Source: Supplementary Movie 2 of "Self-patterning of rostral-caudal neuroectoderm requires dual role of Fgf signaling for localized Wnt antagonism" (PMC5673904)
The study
The authors grow mouse embryonic stem cells (ESCs) as floating 3-D aggregates (SFEBq culture, 3000 cells each at seeding) in a chemically defined, growth factor-free medium in which they become neuroectoderm. They use fluorescent reporter lines, drugs and gene expression analysis to study rostral-caudal regional identity and what Fgf and Wnt signalling do in it.

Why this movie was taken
It is part of the basic description of untreated aggregates. The cells are a dual knock-in line, Six3::Venus//Irx3::Tomato. Venus (green) reports expression of Six3, a rostral (forebrain) marker; tandem Tomato (red) reports Irx3, a caudal marker. One aggregate, mounted in collagen I, is filmed by confocal time-lapse. After an opening label card there are three panels of the same aggregate: left, DIC with green and red; centre, green and red; right, red alone, contrast-enhanced to show dim signal. Culture days 3 to 7, one frame per hour, played at 15 fps; the printed clock ends at 96:00 (hours). No scale given for the movie.

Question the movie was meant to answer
When and where do the Six3 and Irx3 reporter signals appear in the aggregate, and does their distribution change over time?

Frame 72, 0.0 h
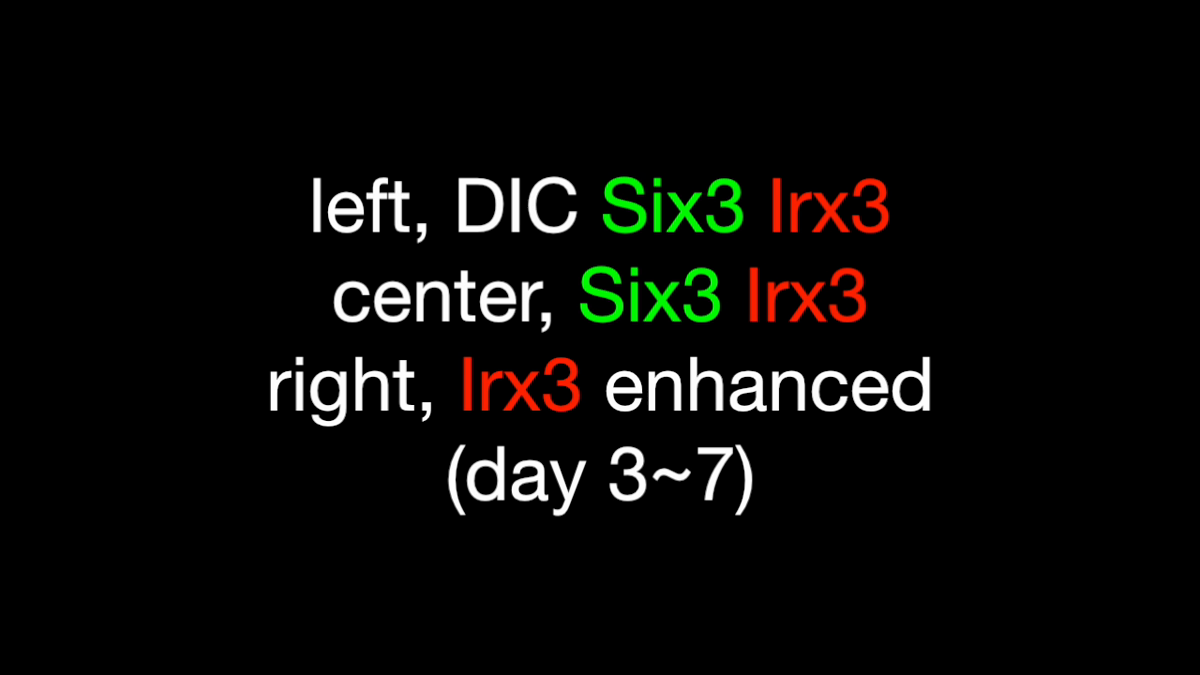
The system is a floating ball of mouse embryonic stem cells, 3000 at seeding, turning into neuroectoderm without added growth factors, so any regional pattern must come largely from signals the cells make themselves. In such aggregates, cells generally leave pluripotency through an epiblast-like state and then build a polarised neuroepithelium. In the embryo, Six3 is a transcription factor of the most rostral neural plate, the future forebrain and eye field, where it restrains Wnt signalling, including Wnt1 (PMC3781296); Irx3 marks neural plate caudal to it. In chick, the border between the two domains foreshadows a boundary within the forebrain (PMC2217525), and mutual repression is a proposed way to sharpen it, although in mouse a gap has been described between Six3 and another Irx gene, Irx1 (PMC2954313). Wnt and Fgf generally push neural tissue toward caudal fates. Venus and Tomato therefore report which regional programme each cell has switched on, although both proteins need time to mature and can outlast transcription, so they lag behind the genes.

The experiment asks whether one untreated aggregate, held in collagen, becomes rostral, caudal or both between days 3 and 7, and whether the two identities mix or separate.

This opening frame is only the label card, so it shows no cells, and the absence of signal says nothing about expression. At day 3 the cells are probably just approaching neural commitment, with little of either reporter yet; the first image must test that.

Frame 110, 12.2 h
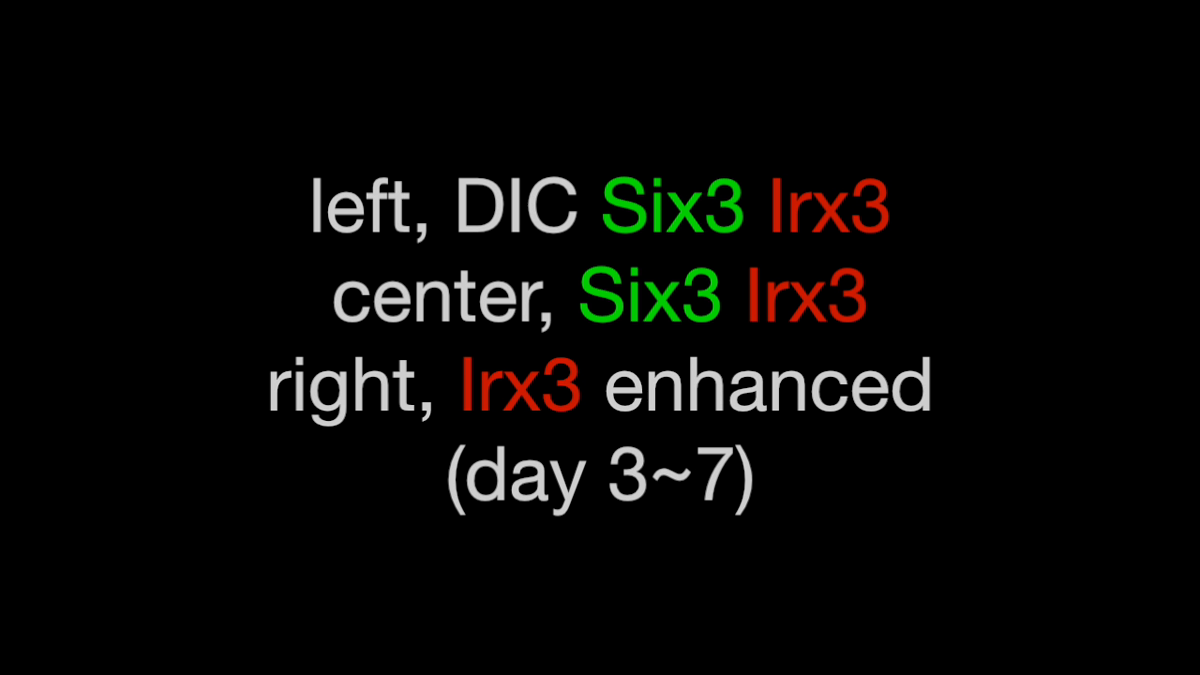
The aggregate is still out of view: the label card is only fading, so this frame says nothing about whether Six3 or Irx3 has been switched on. The 12.2 h in the label is counted from frames of the card and is not culture time; the cells have not been shown to age by half a day, and the printed clock should be trusted once the aggregate appears.

What the first image has to settle is the starting state. If the cells are still epiblast-like, both Venus and Tomato should be near background across the ball. If some have already committed to neuroectoderm, the reporter that appears first, and whether it starts throughout the aggregate or in a patch, will hint at which regional programme these cells probably adopt without added Wnt or Fgf. Faint Tomato in the contrast-enhanced panel will need caution, because autofluorescence from dying cells could look similar.

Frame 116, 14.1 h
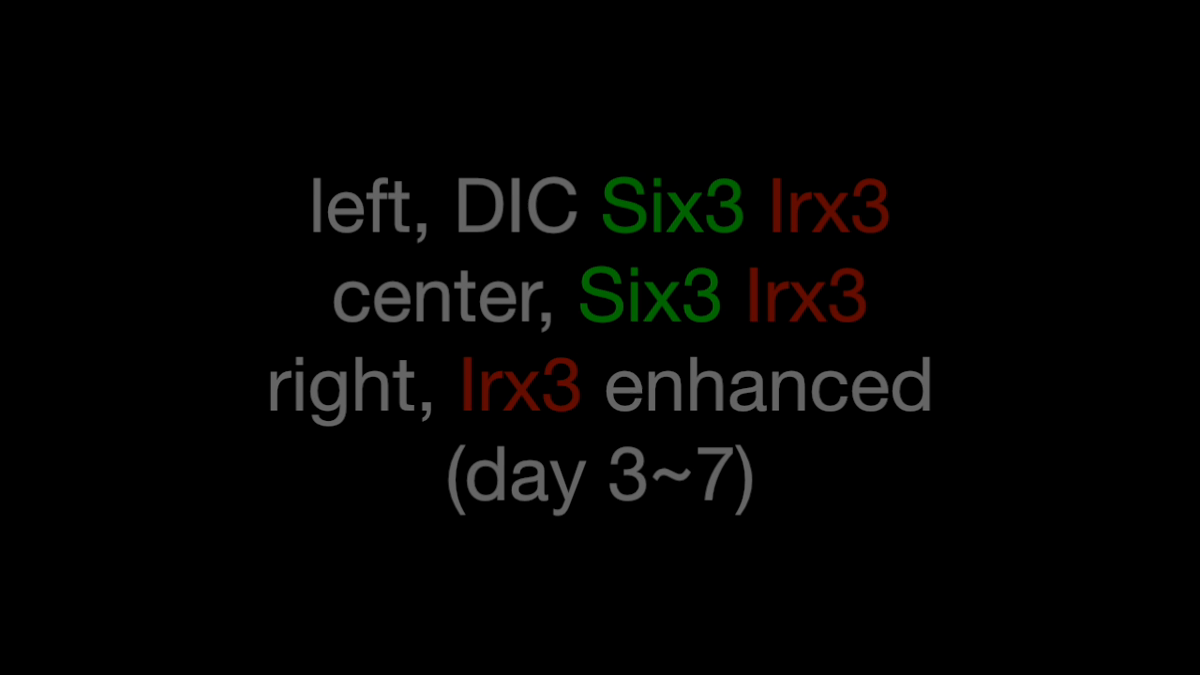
The aggregate has still not come into view; only the label card is dimming, so this interval carries no evidence about Six3, Irx3 or the state of the cells, and no culture time should be counted for it.

One point is worth holding ready for the first image. Venus and Tomato will be read from a thick, scattering ball of cells, so a weak signal from its centre could mean either that inner cells have not switched on the gene or that their light does not reach the objective. A difference between regions at the same depth, such as one side of the rim against the other, would be much better evidence that cells have taken on different regional identities.

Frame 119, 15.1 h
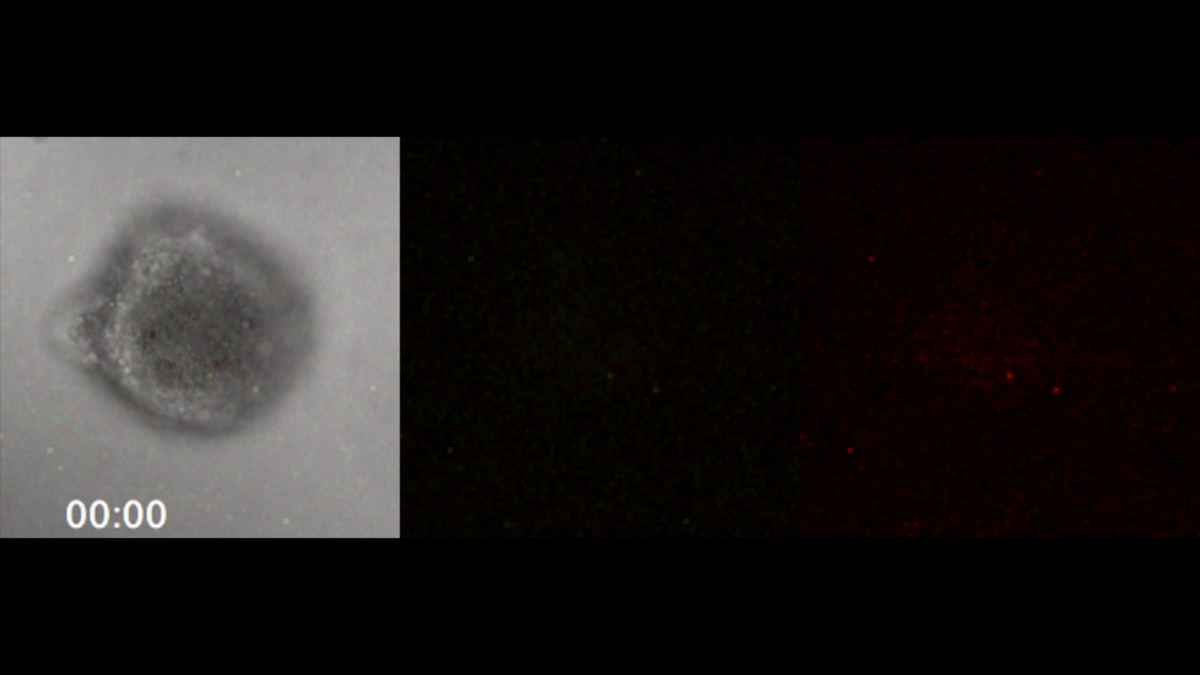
At day 3 (printed clock 00:00) the aggregate has no clear regional identity. Its cells have joined into one compact mass, but Venus is at background throughout, so no Six3 programme is detectable. Only the contrast-enhanced panel shows a diffuse Tomato haze over the ball. With no cell outlines or patch in it, it is more likely autofluorescence than early Irx3, and the isolated bright points also occur in the empty gel, so they are detector noise. This fits the earlier expectation of epiblast-like cells that have not yet committed, or have done so too recently for reporter protein to mature; these two markers cannot tell those apart.

The ball is already asymmetric in shape: a small knob of loosely packed, rounded cells projects from one side. These are probably shed or dying cells, or a late-joining clump. Neither reporter distinguishes this side, so the knob is no evidence of a rostral-caudal axis.

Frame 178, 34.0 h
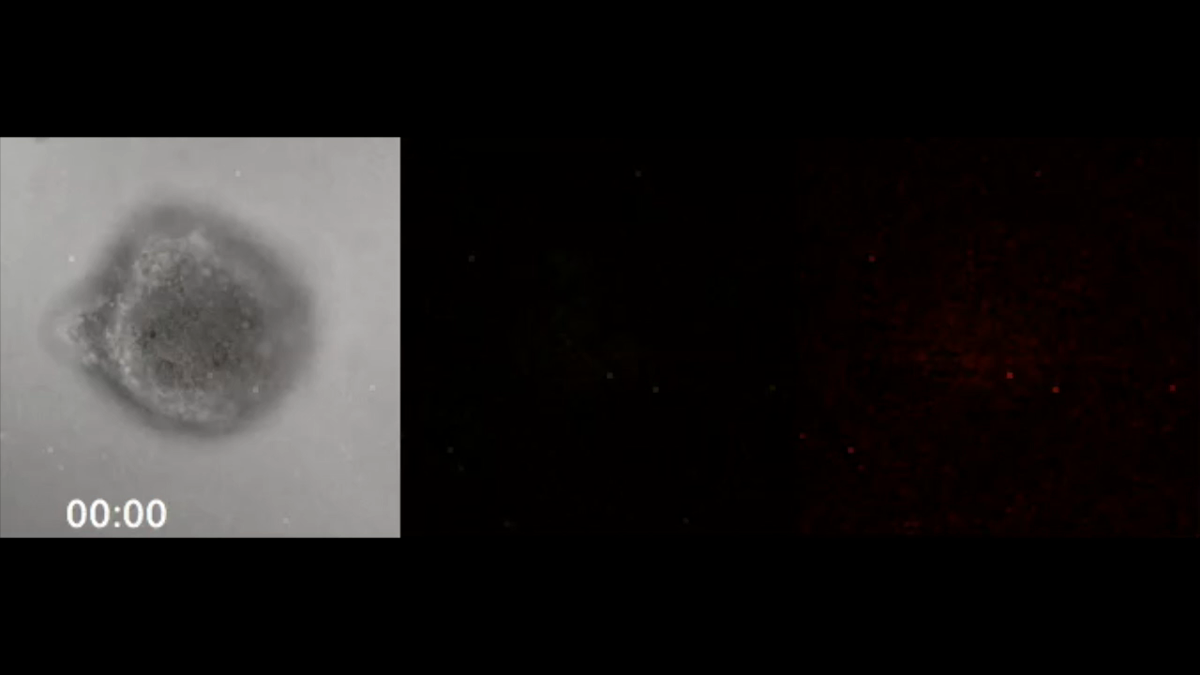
The aggregate has not aged: the printed clock still reads 00:00 and every cell, including those in the side knob, sits exactly where it was, so this is the same day 3 image held on screen. The small loss of fine texture comes from video compression, and the interval says nothing about how fast the cells commit to neuroectoderm or switch on either gene.

My earlier statement that Venus is at background throughout was slightly too firm, because a barely visible haze lies over part of the cell mass. It is too weak to separate the first Six3 expression from autofluorescence. A real onset should brighten over successive hours and resolve into cells or a patch, whereas autofluorescence would probably stay dim and diffuse. The same test applies to the Tomato haze. For now, the aggregate shows no convincing rostral or caudal territory.

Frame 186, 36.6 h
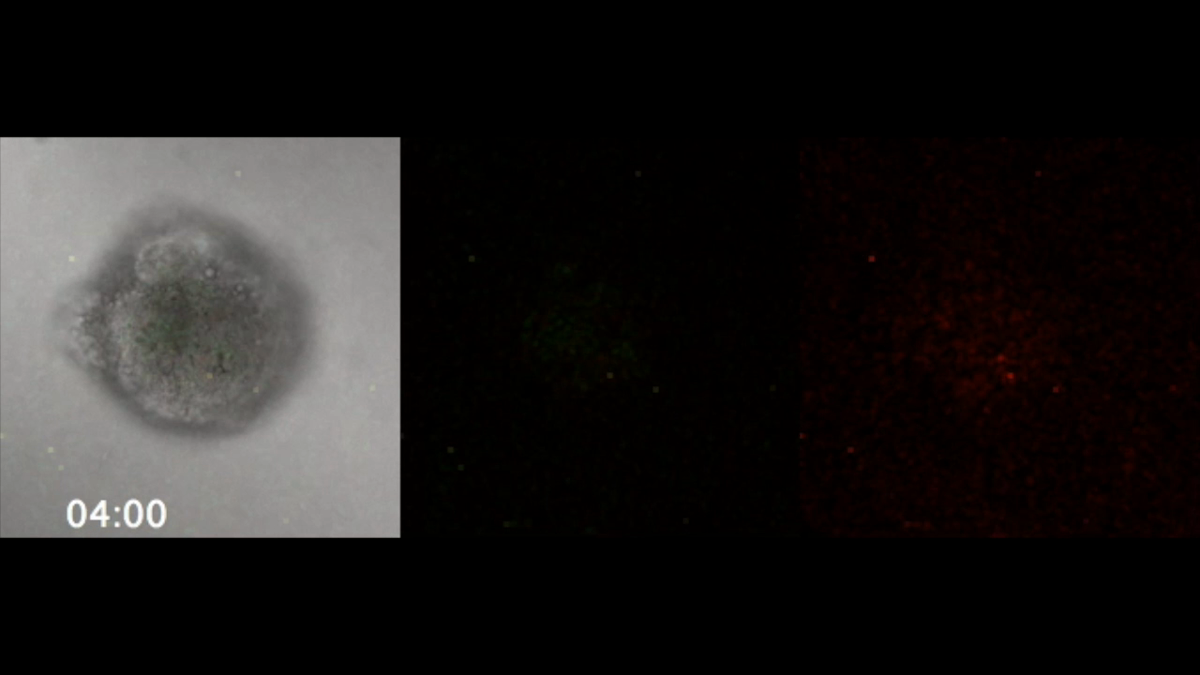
The aggregate is probably beginning to switch on Six3: over the first four hours of day 3 (printed clock 00:00 to 04:00), faint Venus brightens hour by hour across the middle of the cell mass and is now visible even over the DIC image. A steady rise fits reporter protein accumulating in cells entering a rostral neural programme better than fixed autofluorescence, but the signal is still grainy and resolves no single cells.

Tomato is less convincing. Its haze over the ball also strengthens, but only with enhanced contrast, and speckle in the empty gel rises with it, so low Irx3 expression remains possible but unproven. The two signals overlap broadly, with no separate territories.

The cells are also rearranging: the side knob changes from pointed to blunt and a rounded lobe becomes distinct near the rim, probably through cell movement and compaction, although a small focus shift could contribute. The isolated bright points mostly stay put as cells move, supporting detector noise.

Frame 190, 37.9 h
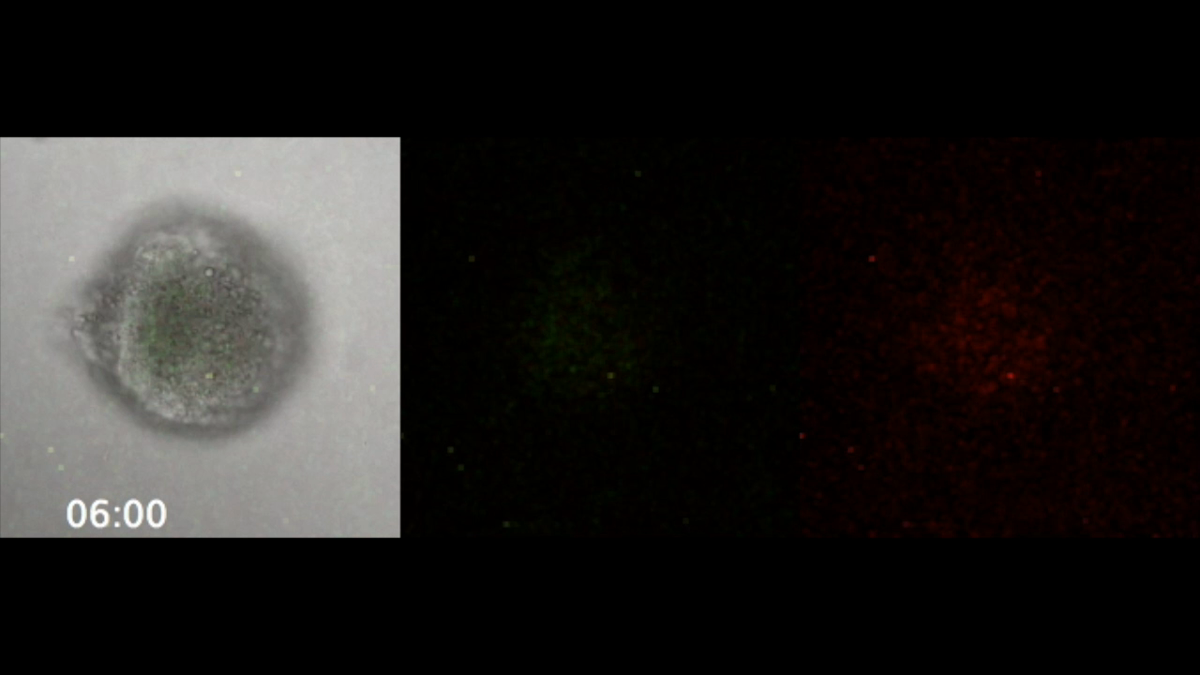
The aggregate probably continues to build up Six3 reporter. From 04:00 to 06:00 on the printed clock, Venus, though still faint, about doubles over the middle of the cell mass and spreads across more of it, as expected if many cells are entering a rostral neural programme at about the same time rather than one founder patch expanding. The signal is still too grainy to count cells, and its absence from the blurred rim may be optical.

Tomato also becomes denser over the ball, with hardly any matching rise in the gel speckle, so the signal comes from the cells. That makes weak early Irx3 somewhat more plausible, but autofluorescence is not excluded; bleed-through is unlikely to explain all of it, because a haze was already there at 00:00 when Venus was at background. The two signals still overlap, with no separate territories.

The cells keep rearranging: the side knob narrows, and the rounded lobe near the rim loses its distinct border. A small focus shift could hide that border, since the central texture sharpens too, so the lobe has not clearly been absorbed.

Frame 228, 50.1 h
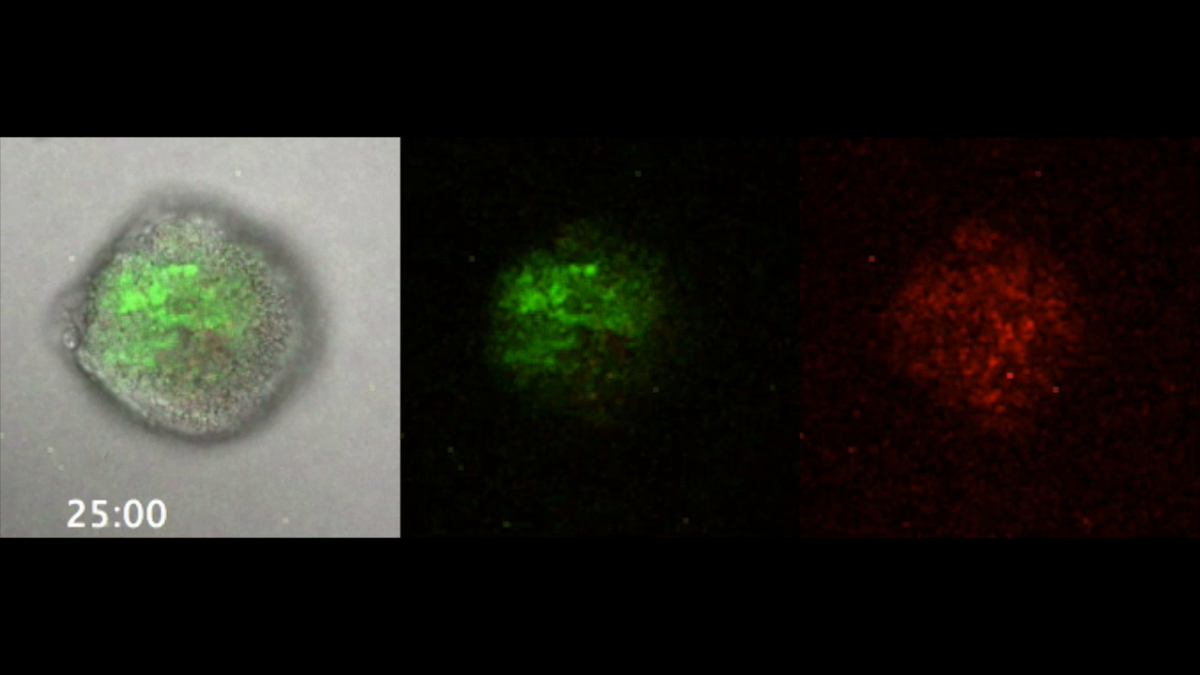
The aggregate's cells have now clearly switched on Six3, and late on day 3 the expression becomes uneven. Total Venus climbs steadily from about 06:00 to 25:00; what changes is where it accumulates. It starts broadly, with only small brighter clusters, but between 14:00 and 25:00 it nearly triples on the knob side and neighbouring rim and stays almost flat in a sector away from the knob, so by 22:00 to 25:00 it is concentrated in clumps. Broad rostral commitment followed by local divergence probably explains this, as cells amplify, hold or lose Six3 under differing self-made signals; cell sorting could also contribute.

Tomato becomes stronger and wider, but it is about as strong over the Venus-rich side as in the Venus-poor sector and brightest near the middle of the ball. Similar Tomato in both places argues against simple light loss as the reason for the Venus gap. Low Irx3 in many cells is plausible, but no separate caudal territory is established.

The aggregate also enlarges, its projected area growing by about a fifth, probably through proliferation. The rim lobe stands out sharply at 15:00 and then smooths into the surface, so those cells are probably being incorporated as the ball compacts.

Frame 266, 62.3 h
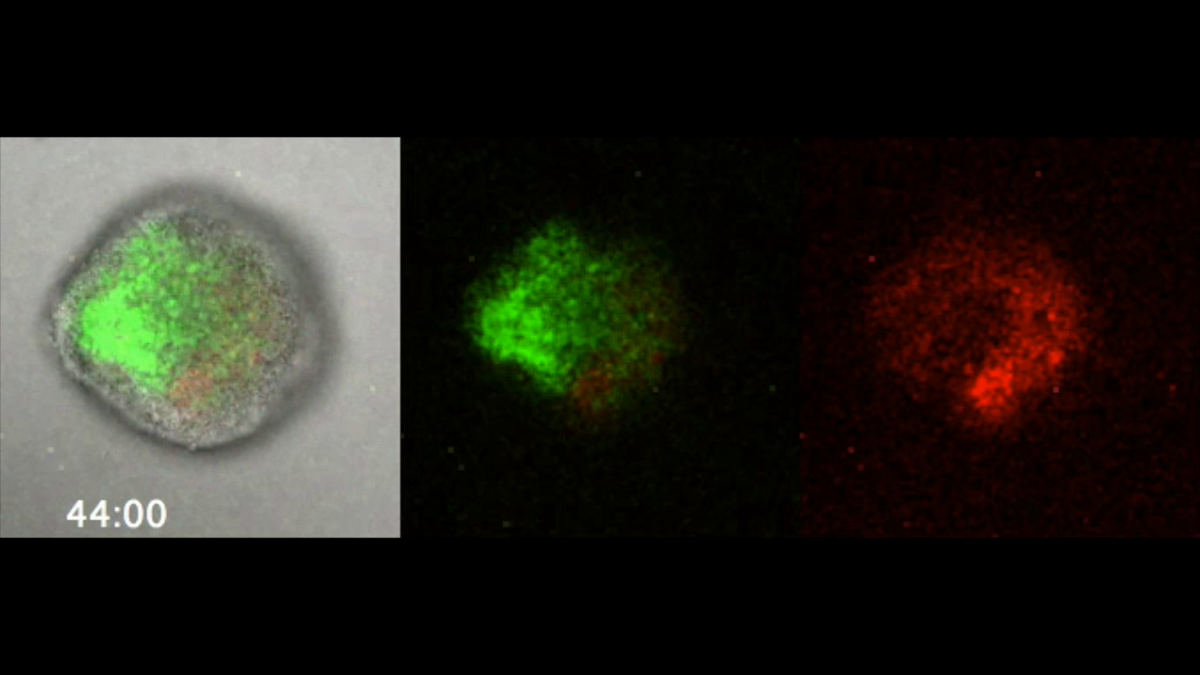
The aggregate is now separating into rostral and caudal territories, from day 4 to almost day 5 (25:00 to 44:00). Cells on the knob side join their patchy Venus clumps into one continuous strong Six3 domain, where Venus doubles, while Tomato concentrates in the Venus-poor sector. A Tomato patch appears near the middle of the aggregate, at the edge of the Venus domain, by 28:00, lies progressively nearer the rim after 31:00, and by 44:00 is the brightest end of a crescent facing away from the Six3 domain. Because it is brightest where Venus is weak, and Tomato on the Six3 side does not rise while Venus there doubles, bleed-through cannot explain it, so Irx3 is now convincingly on.

Mutual repression between Six3 and Irx3, perhaps biased by local Wnt, could sharpen such a difference. The two domains draw apart in opposite directions: their centres of signal go from about a tenth to a quarter of the aggregate's diameter apart. Cell movement or sorting could do this, as could changing expression; rotation alone could not widen the gap. The border is still blurred: weak Venus and Tomato overlap between the domains, from co-expression, lingering Venus or cells stacked in depth. Both reporters fade in the centre after about 36:00 as the ball grows, so light loss may exaggerate the gap there, but it does not explain the one-sided crescent.

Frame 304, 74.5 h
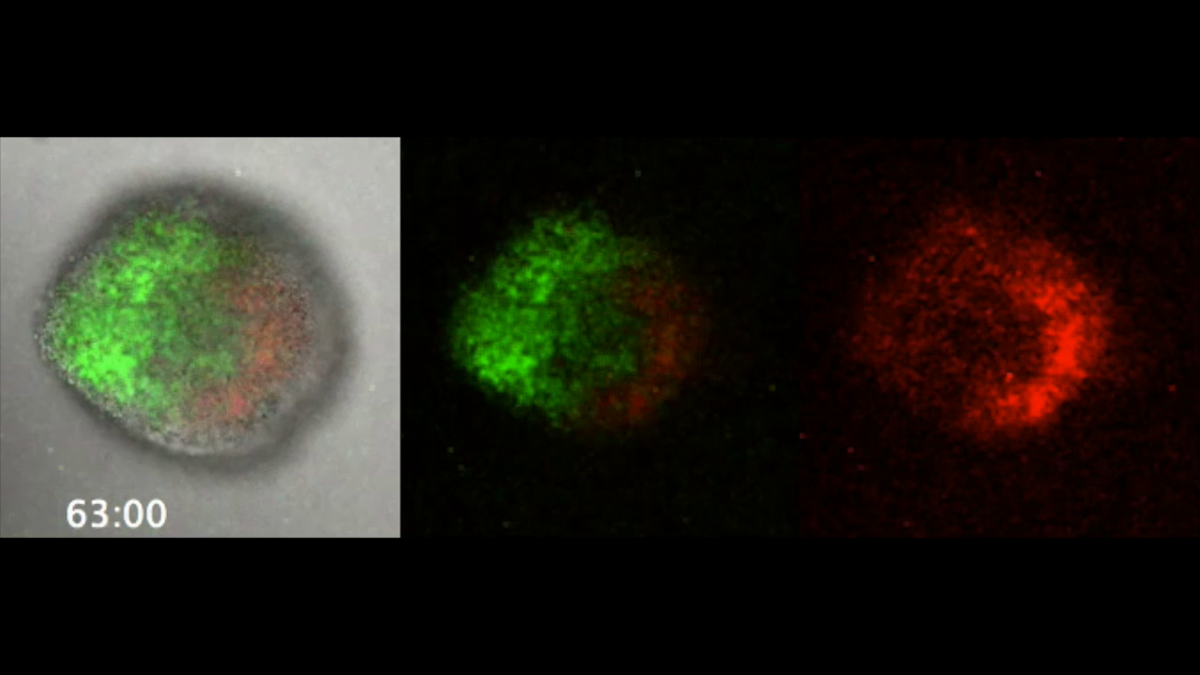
The aggregate consolidates its two identities into opposing territories from late day 4 to past the middle of day 5 (44:00 to 63:00). Tomato first evens out, as the bright patch at one end of the crescent fades into its neighbours by about 53:00. It then intensifies from 56:00, most strongly along the rim opposite the knob, and becomes plainly visible without enhanced contrast. Many cells there are probably raising Irx3 together, so one founder patch spreading looks less likely, though cell movement could help even out the signal.

Venus recedes from the Tomato crescent, where it falls by nearly half, making the border clearer, as expected if Irx3 and Six3 repress each other and older Venus is lost or diluted. Sorting could give the same result. The Six3 domain broadens as the aggregate grows. Its brightest part holds its intensity until about 58:00 and only then weakens slightly, mostly in the last two hours, when the transmitted light also dims; lower expression is therefore possible but not shown. Both reporters are dim between the domains, so intermediate cells or light loss at depth remain possible.

